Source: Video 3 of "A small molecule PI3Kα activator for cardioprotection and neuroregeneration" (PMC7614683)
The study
The authors screened for small molecules that act on PI3Kα, which makes the lipid PIP3 at the plasma membrane, and test what one of them, called 1938, does to the purified enzyme, cells and tissues.

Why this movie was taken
It belongs to the live-cell tests of 1938. Wild-type A549 cells (human lung carcinoma) express a GFP-tagged PIP3 biosensor (PH-ARNO-I303E x2), shown in grey. They were kept in serum-free medium for 3 h before imaging. TIRF microscopy images only the thin layer of the cell next to the coverslip, including the plasma membrane. Cells are filmed at baseline, then with 1938, then with 1938 plus BYL719, a known PI3Kα-selective inhibitor (0.5 µM); the label at bottom left gives the current treatment. Single panel; one frame every 3 min for 2 h. The clock at top left reads as hours:minutes, although it is marked 'min'. Scale bar 11 µm. Companion movies show vehicle-treated wild-type cells and PIK3CA-knockout cells given 1938.

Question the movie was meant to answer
Does the PIP3 reporter signal near the coverslip change after each addition, and if so how, when and where in the cell?

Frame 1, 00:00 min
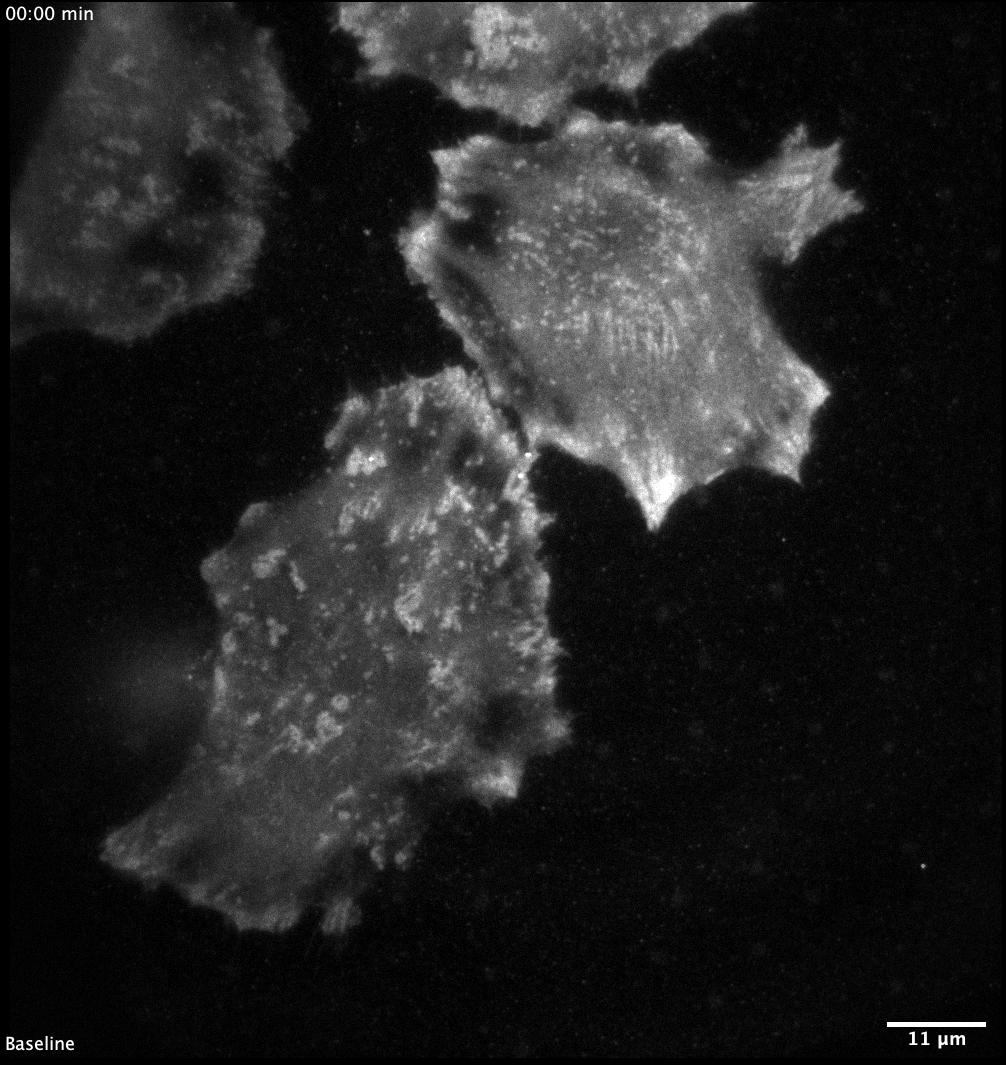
These A549 lung carcinoma cells carry a sensor for PIP3, the lipid that PI3Kα makes by phosphorylating PIP2 on the inner face of the plasma membrane. Normally, growth factor receptors and Ras recruit and activate PI3Kα, PIP3 then draws in PH-domain proteins such as AKT, and phosphatases such as PTEN remove it. The reporter's paired ARNO PH domains bind PIP3, and the I303E change is known to reduce binding to Arf-family GTPases, so its recruitment should follow the lipid. The experiment asks whether 1938 changes this balance without added growth factor, and whether BYL719 shows that any change depends on PI3Kα.

After 3 h without serum, receptor drive should be low, yet the cells remain well spread and the reporter is already present at their bases. In the angular cell it is strongest at the pointed corners and also forms short central streaks; its neighbour below carries scattered patches and clusters. These could be local PIP3, but probably also reflect where the basal membrane lies closest to the glass, including adhesions, since TIRF also excites unbound reporter near the coverslip. One frame therefore cannot give resting PIP3; the informative measure will be each cell's change from this baseline.

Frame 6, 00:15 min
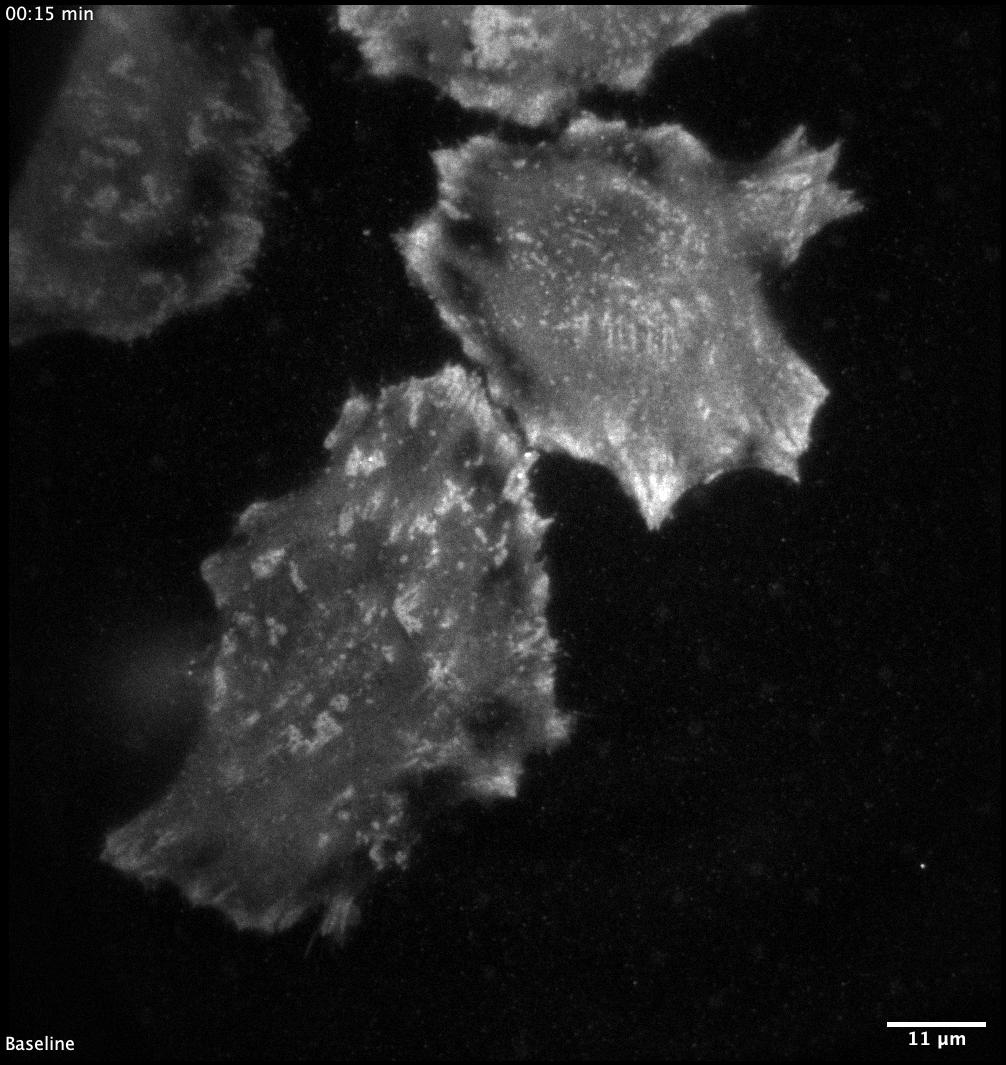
The starved cells hold close to a steady state through these 15 minutes of baseline, with no sustained rise in reporter at their bases. Their outlines barely move and no broad lamellipodium spreads, as expected when PI3K drive is low. Any PIP3 being made is probably matched by its removal, although a steady signal cannot show how fast that turnover is.

The lower cell keeps most of its patches in the same places, and the angular cell keeps its bright corners and central streaks. Lipids in a fluid membrane normally diffuse across such distances within seconds to minutes, so this persistence strengthens the earlier suggestion that the pattern partly marks anchored structures or close membrane contact, though continuous local PIP3 synthesis could also sustain it. The angular cell's brightness wavers slightly without a lasting trend, and the dark zones along its flank shift a little, probably as membrane height changes. A response to 1938 should therefore exceed this small drift.

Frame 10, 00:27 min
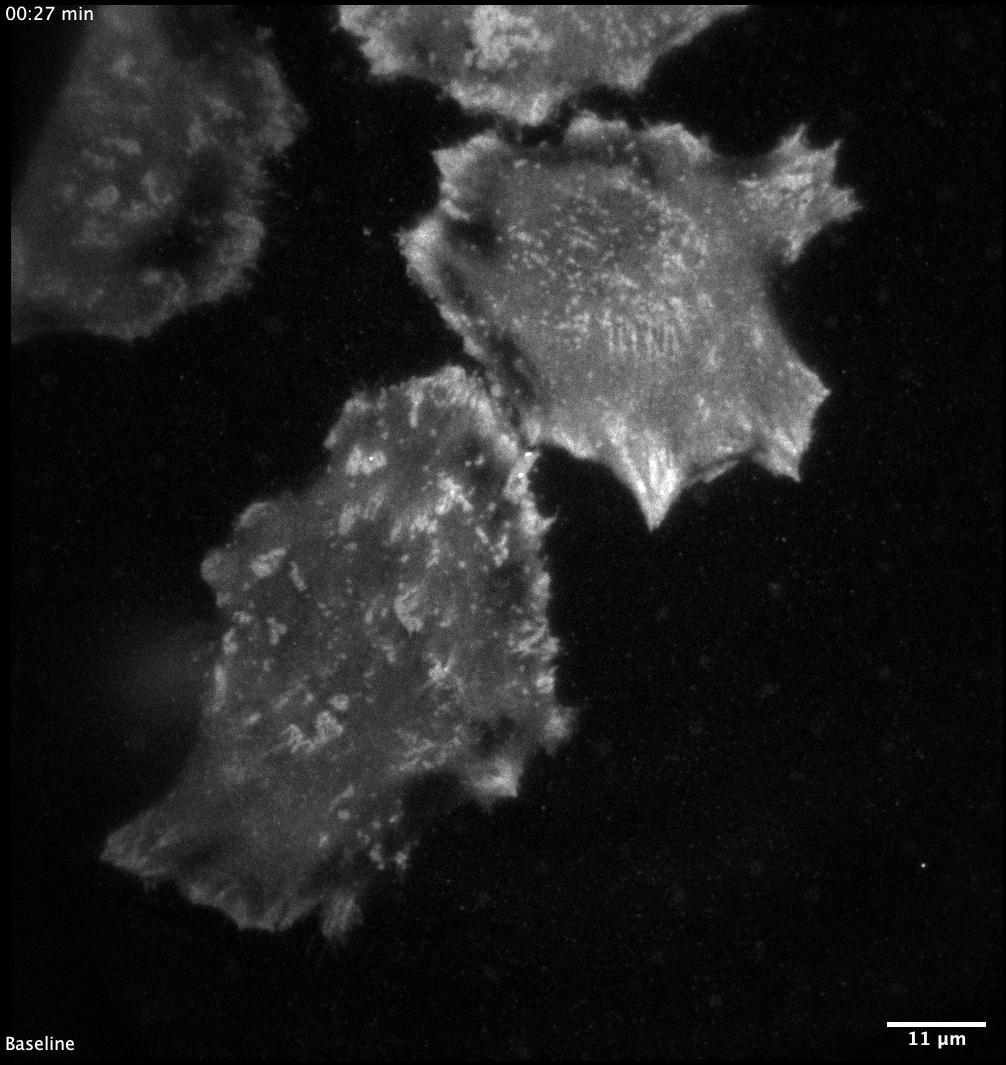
The starved cells stay at their resting balance through this second stretch of baseline, with no sustained gain of PIP3 reporter at the base of any cell. The angular cell keeps its row of short central streaks and its bright corners, and the lower cell keeps most of its clusters in place. Nearly half an hour of persistence makes fixed adhesions or close-contact sites a still more likely source of part of this pattern, although the reporter alone cannot identify them.

The cells are not inert: small rounded lobes along the lower cell's free flank push out and draw back with no clear net gain in footprint, and the dark zone in the angular cell, beside its neighbour, shifts slightly, probably as membrane lifts and resettles. These movements remain local and never develop into broad spreading. The reporter signal over the two main cells slips by only 1 to 3%, about as much as in vehicle-treated cells and perhaps through bleaching, so baseline drift would not imitate a rise after 1938.

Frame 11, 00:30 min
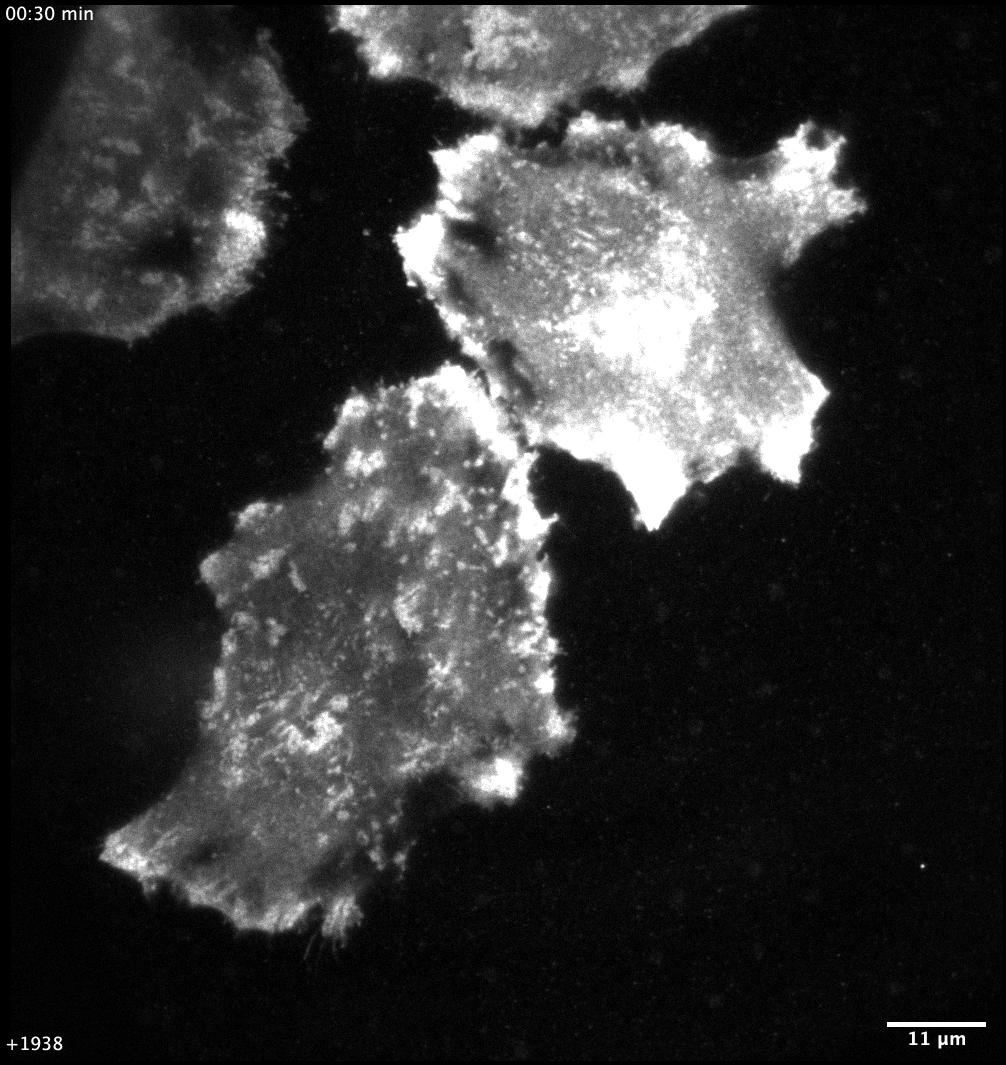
With 1938 added, the cells now appear to make PIP3 faster than phosphatases such as PTEN remove it, although no growth factor was given. Within one 3-min interval, the angular cell gains about 70% in basal reporter, far beyond the 1 to 3% baseline drift, with the strongest gains at its corners and in a central patch that covers many of the short streaks; saturation there hides the full size of the rise. The lower cell gains nearly 60%, most steeply along its margins, especially beside its neighbour, but its interior and many clusters brighten too. The upper-left cell gains about 40%, chiefly in one patch near its edge, and the upper cell about 30%. Vehicle-treated cells in the companion movie show no comparable step, so adding liquid alone is an unlikely cause.

Cell outlines barely move, so the reporter rises before any broad spreading. This speed suits reporter moving from cytosol onto newly made lipid, rather than new protein synthesis. Gains at cell edges may mark more active PI3Kα or more PIP2 there, while closer membrane contact could contribute. The cells' unequal responses may reflect differing reporter, enzyme or phosphatase levels. Dependence on PI3Kα still awaits BYL719.

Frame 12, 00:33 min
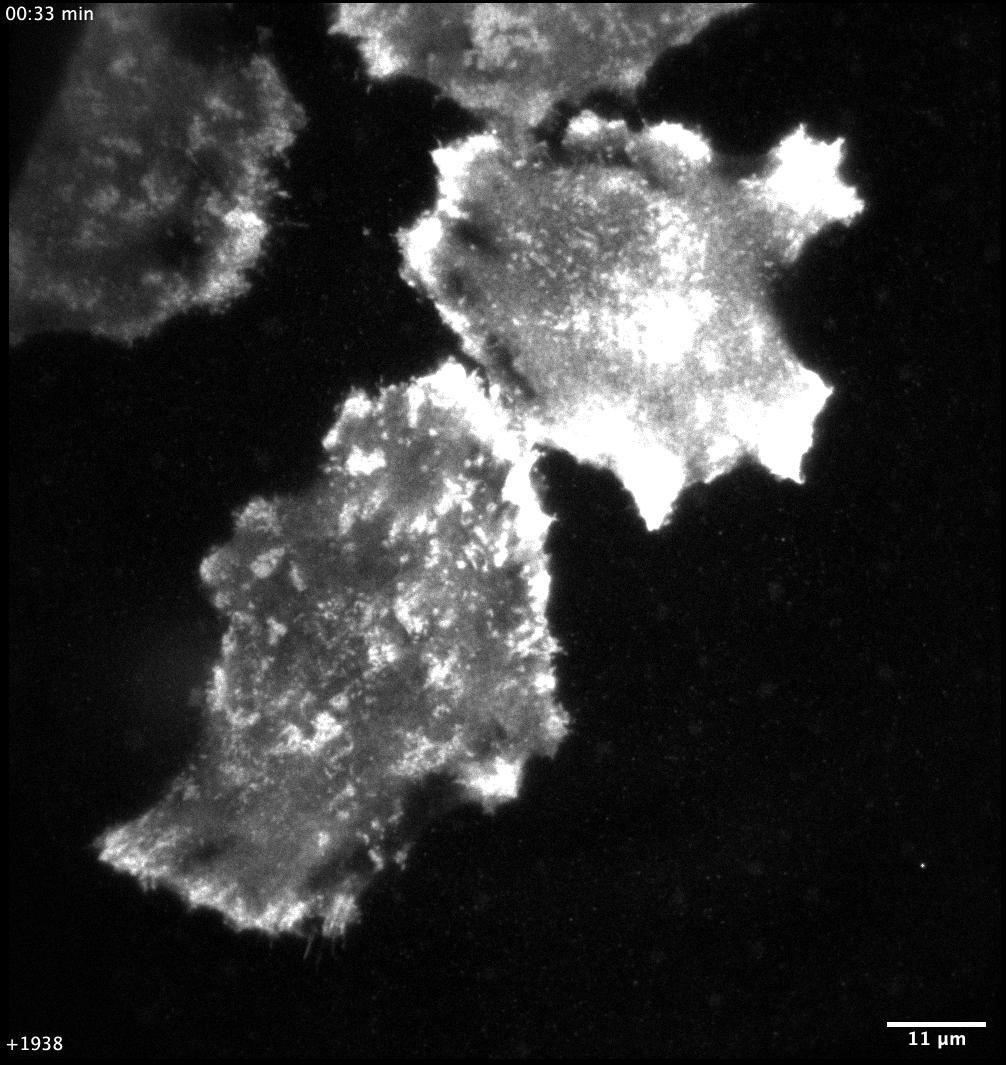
The responding cells now concentrate PIP3 reporter at their margins, but they begin to diverge. In the angular cell, the protrusion farthest from its lower neighbour fills almost uniformly with reporter, and the lobes facing the upper cell and the band between its lower corners also strengthen. Its saturated central patch meanwhile shrinks to about half its area and breaks up at its borders, so the cell's total hardly changes and synthesis and removal must now differ from place to place.

Edge membrane may contain more active PI3Kα or less phosphatase, and its binding sites may draw on a limited reporter pool. Thin, closely attached or folded membrane could exaggerate the contrast. The lower cell is still gaining overall, at its neighbour-facing margin and in many existing clusters, suggesting that these sites can also recruit reporter. In the upper-left cell the edge patch spreads along the margin as its brightest core shrinks, while reporter slips over the rest of the base. The upper cell loses about half of its early rise, so not every cell sustains the response. Outlines still change little, with no broad spreading.

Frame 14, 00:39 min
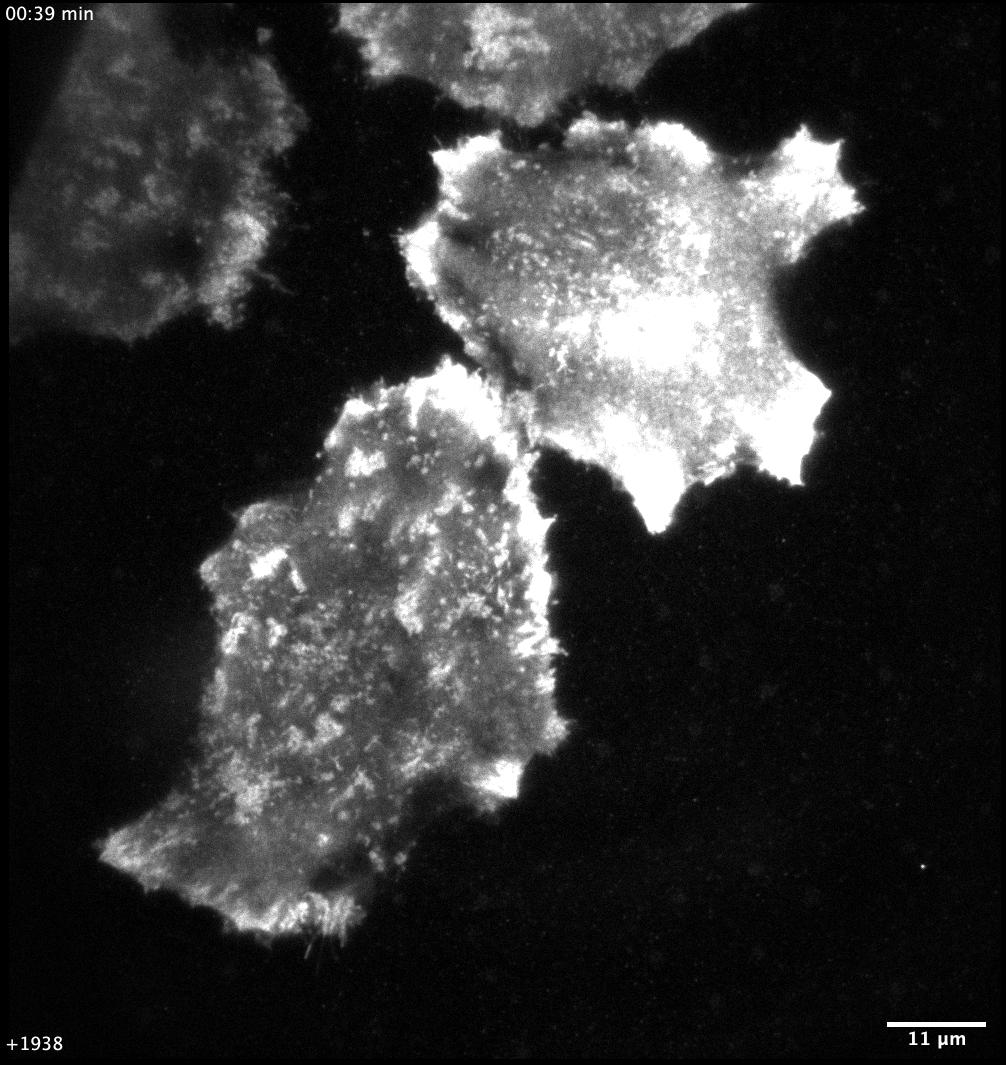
With 1938 present, the angular and lower cells hold PIP3 reporter well above baseline but no longer gain it everywhere, suggesting that faster removal is catching up with synthesis, or that free reporter is running short. Locally the balance still shifts. The angular cell's central patch widens again, reversing its earlier shrinkage, while its protrusion farthest from the lower neighbour loses some of its uniform fill and its lower corners stay saturated.

The lower cell broadens its reporter-rich band at the tip facing the angular cell and strengthens a cluster near its free flank, but several mid-cell clusters fade or break up. Such turnover suggests that these sites are not all fixed adhesions, although changing membrane contact could contribute. At the narrow contact between these two cells, the bright bridge dims, perhaps as membrane lifts. The upper-left cell's edge patch dims by 00:36 but partly recovers by 00:39, lengthening along the margin toward a small lobe that begins to extend there, so reporter and protrusion now coincide. The upper cell has fallen almost to its baseline level despite 1938. Overall spreading remains minimal.

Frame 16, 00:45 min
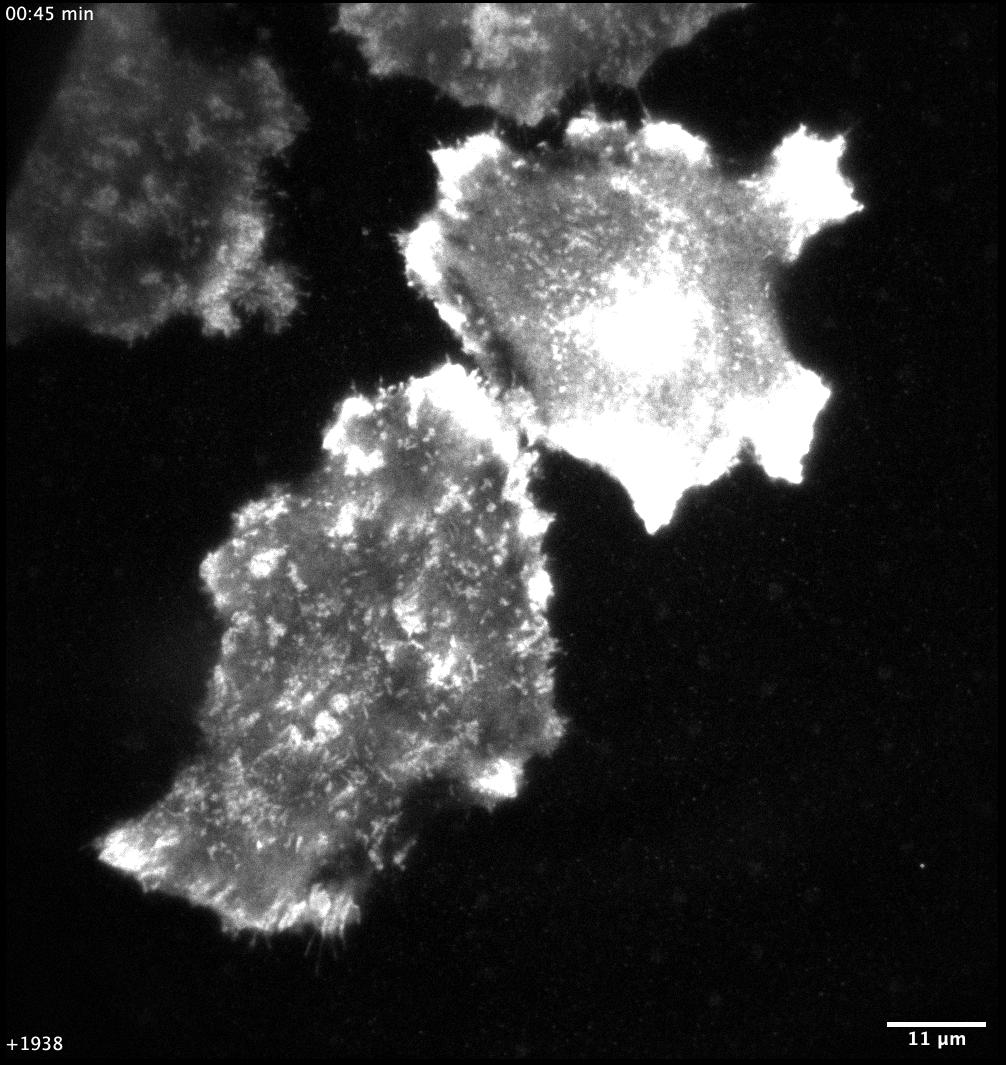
With 1938 still present and no growth factor added, the angular and lower cells gain PIP3 reporter again and reach their highest levels so far, more than 80% above baseline, so synthesis probably outpaces removal there once more. In the angular cell the far protrusion refills first; by 00:45 its central patch has enlarged and its lower margin has become a nearly continuous band between the corners. This renewed gain argues against my earlier suggestion that the cell was settling at a plateau or had run out of free reporter.

The lower cell gains overall but unevenly. Its tip, tail, the shoulder beside it and part of its free flank strengthen and its interior brightens, while the long rim below the contact breaks into separate patches. PI3Kα activity and phosphatase removal may therefore balance differently along one membrane, although changing contact with the glass could contribute. In the upper-left cell the edge patch brightens again as the small lobe beside it extends and broadens, the lobe itself carrying only modest reporter. The upper cell by contrast now sits at or slightly below its baseline level. Overall outlines still change little, so PIP3 accumulation has not produced broad spreading.

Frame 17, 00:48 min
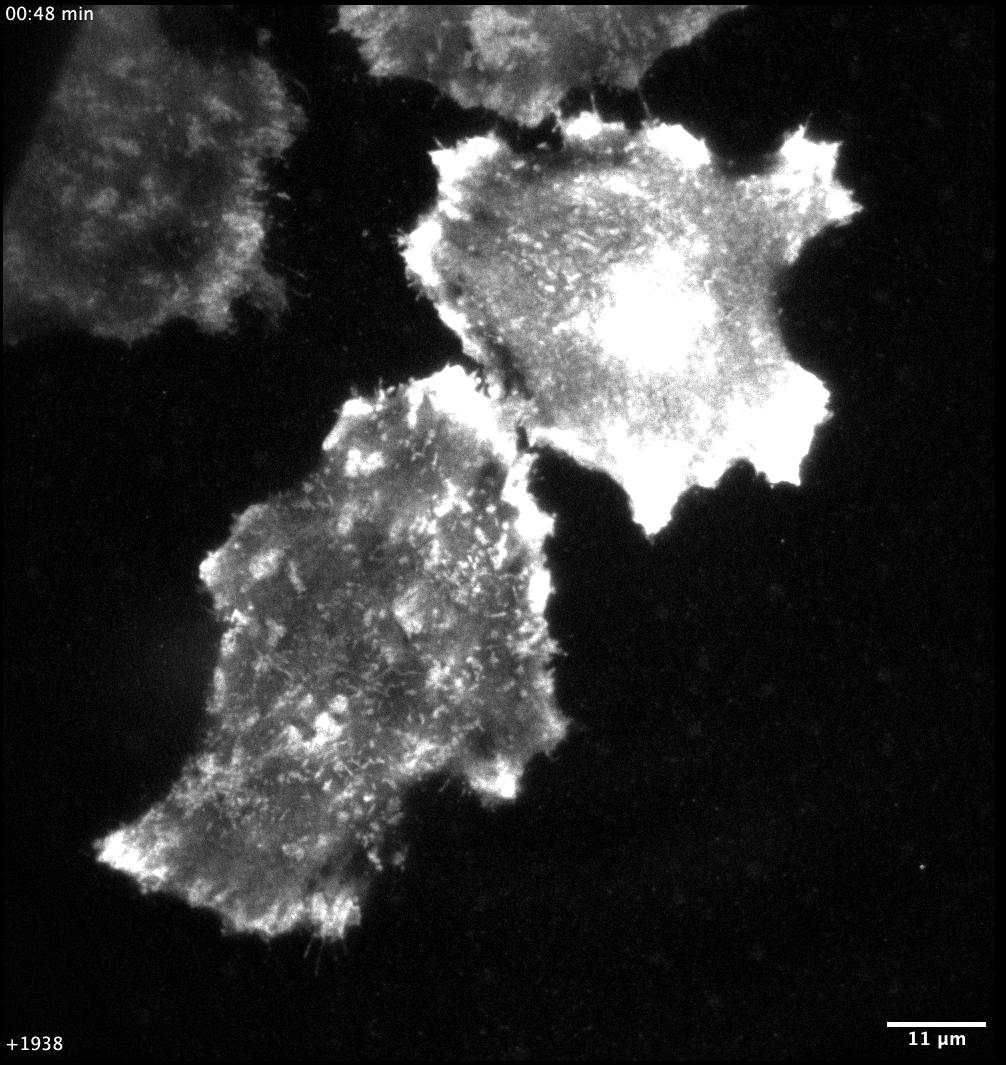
With 1938 still present, the cells keep PIP3 reporter high but shift where it collects, so synthesis and removal seem to remain locally unsettled. The angular cell's total hardly changes: its far protrusion loses its uniform fill, leaving reporter mainly at its tips, while its central patch keeps its size and its lower corners stay saturated. The loss is thus a local redistribution and not a fall across the cell.

The lower cell gives back part of its last gain, mostly from its interior and free shoulder, where clusters shrink or fade, while it rebuilds a more continuous reporter-rich rim just below the contact. Inside the rim, more distinct dots and short rods appear; these may be membrane folds, adhesions or vesicles carrying PIP3. A dark gap opens at the contact, probably where membrane lifts or separates.

The upper-left cell withdraws much of its small lobe as its edge patch dims, leaving fine processes that are probably retraction fibres. That extension was thus transient, and PIP3 accumulation still brings no broad spreading.

